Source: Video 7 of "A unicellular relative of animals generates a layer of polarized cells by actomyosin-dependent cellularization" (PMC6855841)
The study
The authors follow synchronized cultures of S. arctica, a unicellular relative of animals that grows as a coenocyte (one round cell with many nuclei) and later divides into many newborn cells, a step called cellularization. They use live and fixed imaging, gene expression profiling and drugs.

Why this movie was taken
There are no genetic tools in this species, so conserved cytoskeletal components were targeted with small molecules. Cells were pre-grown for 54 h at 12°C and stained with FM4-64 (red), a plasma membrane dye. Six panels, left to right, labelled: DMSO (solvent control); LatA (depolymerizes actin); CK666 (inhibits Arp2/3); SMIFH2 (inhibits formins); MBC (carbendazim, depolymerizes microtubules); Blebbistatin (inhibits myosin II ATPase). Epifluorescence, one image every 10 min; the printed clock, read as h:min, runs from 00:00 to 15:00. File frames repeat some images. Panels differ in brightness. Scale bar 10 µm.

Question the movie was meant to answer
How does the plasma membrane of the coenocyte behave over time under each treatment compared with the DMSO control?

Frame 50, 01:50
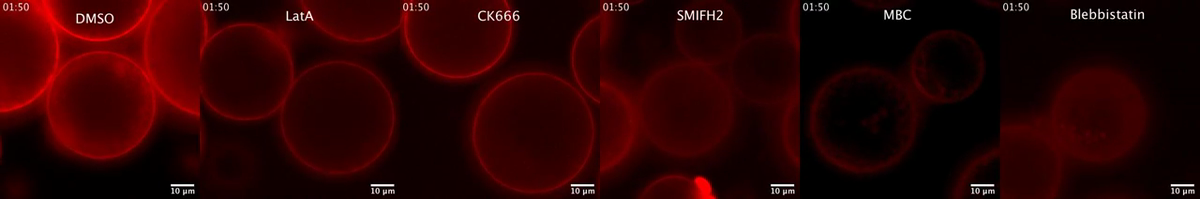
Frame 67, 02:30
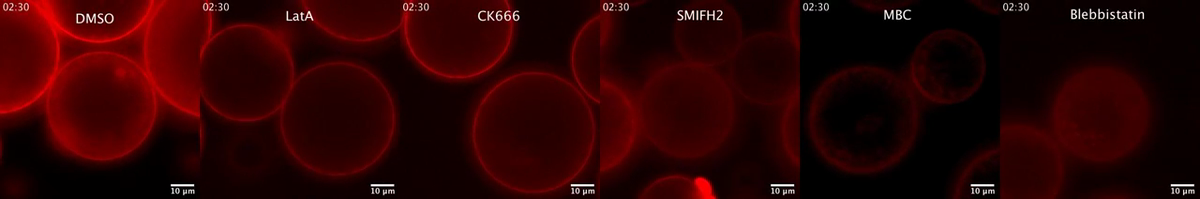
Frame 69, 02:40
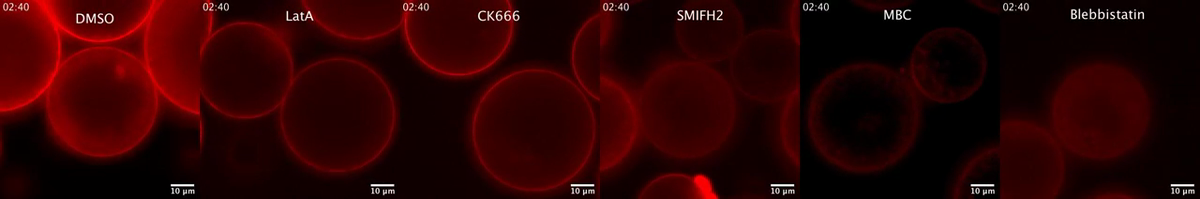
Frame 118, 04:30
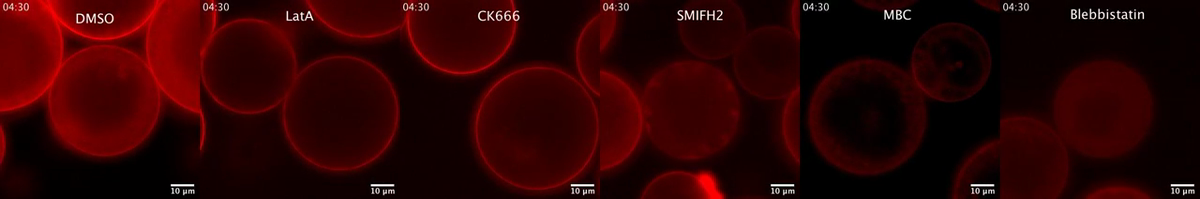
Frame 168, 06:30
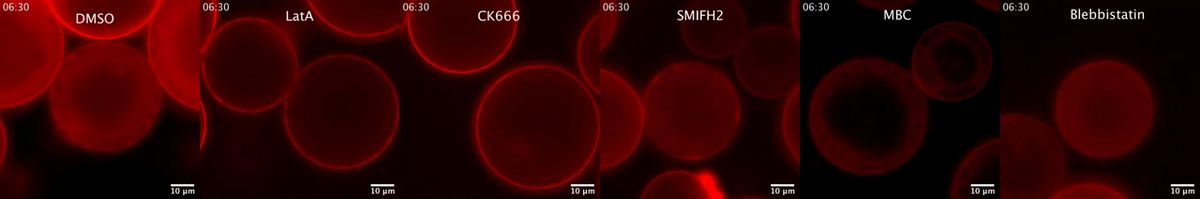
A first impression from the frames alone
LatA and CK666 coenocytes take up little FM4-64, while the other four conditions fill with internal dye. Seen: LatA and CK666 coenocytes keep a thin, sharp FM4-64 rim and a dim, almost structureless interior for 15 h (CK666 has only a faint haze). DMSO, MBC and blebbistatin cells gain internal spots within the first hours and SMIFH2 gains patches from about 04:10. All four later show a broad diffuse band or a general rise in signal. Established: FM4-64 enters cells by endocytosis, which in yeasts depends on actin and Arp2/3. Inference: Arp2/3-built actin may drive endocytosis and membrane recycling here, while microtubules and myosin II are dispensable for it. Failure to furrow in LatA and CK666 could then partly reflect a starved membrane supply, and not only a missing furrow machine. Focus and panel brightness are serious confounds: the LatA and CK666 rims are the best focused.

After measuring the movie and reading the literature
Actin-blocked coenocytes barely fill with membrane dye
In the four actin- or Arp2/3-blocked coenocytes that could be measured, a surface membrane dye stayed mostly at the rim for 15 hours, while four untreated or microtubule-blocked coenocytes filled with it before dividing; whether this is blocked membrane uptake or an earlier developmental arrest is untested.

The tests that would settle the mechanism (dye pulse and wash, second tracer, confocal sections, drug after arrest) are not in these files. What can be tested is where the dye sits over time.

FM4-64 marks the plasma membrane and normally reaches internal membranes by endocytosis (established). In 4 of 4 measured LatA or CK666 coenocytes the interior-to-rim ratio stays at 0.57 or below for 15 h; the main cells go 0.42 to 0.43 and 0.43 to 0.49. DMSO climbs from 0.44 to 0.81 by 05:30 and MBC from 0.13 to 0.88 by 11:10, both before furrows, as does the second MBC cell. DMSO and MBC form a bright cortical band round a dark centre; LatA and CK666 do not.

Several measurements cut the claim back. SMIFH2 is flat, 0.75 to 0.76. Blebbistatin starts at 0.78, and blurring a LatA cell to equal edge softness gives about 0.6, so focus explains much of both starts. Part of the DMSO rise is rim loss. The second LatA cell rises to 0.54. The CK666 interior doubles with its rim, and a soft internal patch shows from about 02:10 to 06:50. 'The other four fill' is therefore too strong.

The best control is in another movie. The untreated Video 4 coenocyte begins like LatA, at 0.36, and reaches 1.26 by 04:40 with a steadily sharp edge, before furrows show. A Video 8 blebbistatin cell rises from 0.48 to 0.94, though it starts with retracting furrows. A focused rim does not by itself keep the interior dark. That is one cell per movie.

The cause is open. A block of actin-dependent endocytosis fits. So does arrest: the paper shows that LatA and CK666 stop earliest, and CK666 cells keep cortical patches. If filling belongs to a later stage, arrest alone would do. In yeast LatA inhibits endocytosis, yet FM4-64 uptake often survives loss of myosin-I or WASP. Death is unlikely, since the coenocytes stay intact for 23.5 h in Video 6. Membrane starvation of furrows has no test here; a 2026 paper shows a brefeldin-sensitive supply is needed in this species, a different route.

The source paper reports blocked invagination only; its figure prints the dark interiors without comment. No ichthyosporean endocytosis study turned up. This is a plausible new case of a known principle on one or two cells per drug. Giving CK666 to coenocytes already arrested by blebbistatin, with a dye pulse and wash, would separate uptake from stage.

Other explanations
1. Stage arrest: filling belongs to the programme before furrowing and LatA and CK666 coenocytes stop before it. For: CK666 arrests at patches before nodes, LatA has no actin, while SMIFH2 and blebbistatin arrest later; filling precedes furrows in DMSO, MBC and Video 4. Against: Video 4 dye rises smoothly from time 0, more like uptake than a stage switch. Likelihood about 0.35; not separable here.
2. Focus and out-of-focus rim haze: explains much of the SMIFH2 and blebbistatin starting ratios and may add to DMSO; fails for MBC and Video 4. About 0.15.
3. Display scaling and dye load: backgrounds differ (15-16 in LatA, CK666, SMIFH2; 0-1 in DMSO and MBC; 6 in blebbistatin). Within-cell trends reduce but do not remove this. About 0.1.
4. Toxicity: LatA and CK666 coenocytes stay intact and round for 23.5 h in Video 6, so death is unlikely. Radii from 04:00 to 16:00 are flat or slightly down (LatA 38-37, 41-39, 35-35, 26-27; CK666 34-33, 38-37, 38-38, 25-25), while MBC gains 1-3 px, SMIFH2 0-4 and blebbistatin is mixed: slowed metabolism stays possible. About 0.15.
5. Non-endocytic dye entry in filled cells: not excluded; the spots and the band round a dark centre argue for membrane organelles. About 0.1.
These overlap, so they need not sum to 1.

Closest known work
Nearest in principle, PMC4114835 (opened in passages): budding yeast. LatA at doses that disassemble patches inhibits endocytosis, but FM4-64 bulk uptake often continues when myosin-I or Las17 (WASP) is lost. Same: actin-dependent uptake. Different: organism; and it warns that FM4-64 uptake need not track the classic Arp2/3 route.
Nearest in organism, PMC13710129 (opened in passages): S. arctica with FM4-64. High-dose brefeldin A blocks cellularization, MBC only disorders furrows, actin inhibition is cited as abolishing invagination. Different: secretory supply; no dye-uptake assay under actin drugs in the passages read.
PMC6908435 (abstract in search; opened at drug and dye keywords, no match): WASp-activated Arp2/3 drives endocytic invagination in two yeasts.
PMC6013282 (opened at keywords): S. arctica growth; only a vacuole passage matched.
Not opened, abstracts only: PMC12422587 (Arp2/3 burst at Aspergillus endocytic patches); PMC8211606 (Chara fluid-phase dye uptake poorly sensitive to cytochalasin D).
Left as new: only the dye-distribution difference in an ichthyosporean; no paper on endocytosis in one was found.

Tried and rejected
Core/rim and annulus/rim ratios from fitted circles (a check was a failed script). Spot contrast as an uptake measure in neighbouring cells: rejected, overlaps, labels and panel edges dominate. SMIFH2 as an example of filling: rejected, flat ratio. SMIFH2 small neighbours as evidence either way: rejected, dim rims and a small absolute rise. Blur simulation for focus: removes much of the SMIFH2 and blebbistatin contrast, not MBC. Video 6 radius fits: too noisy for a growth claim. Membrane starvation: no measurement bears on it. Literature searches for ichthyosporean endocytosis: nothing found.

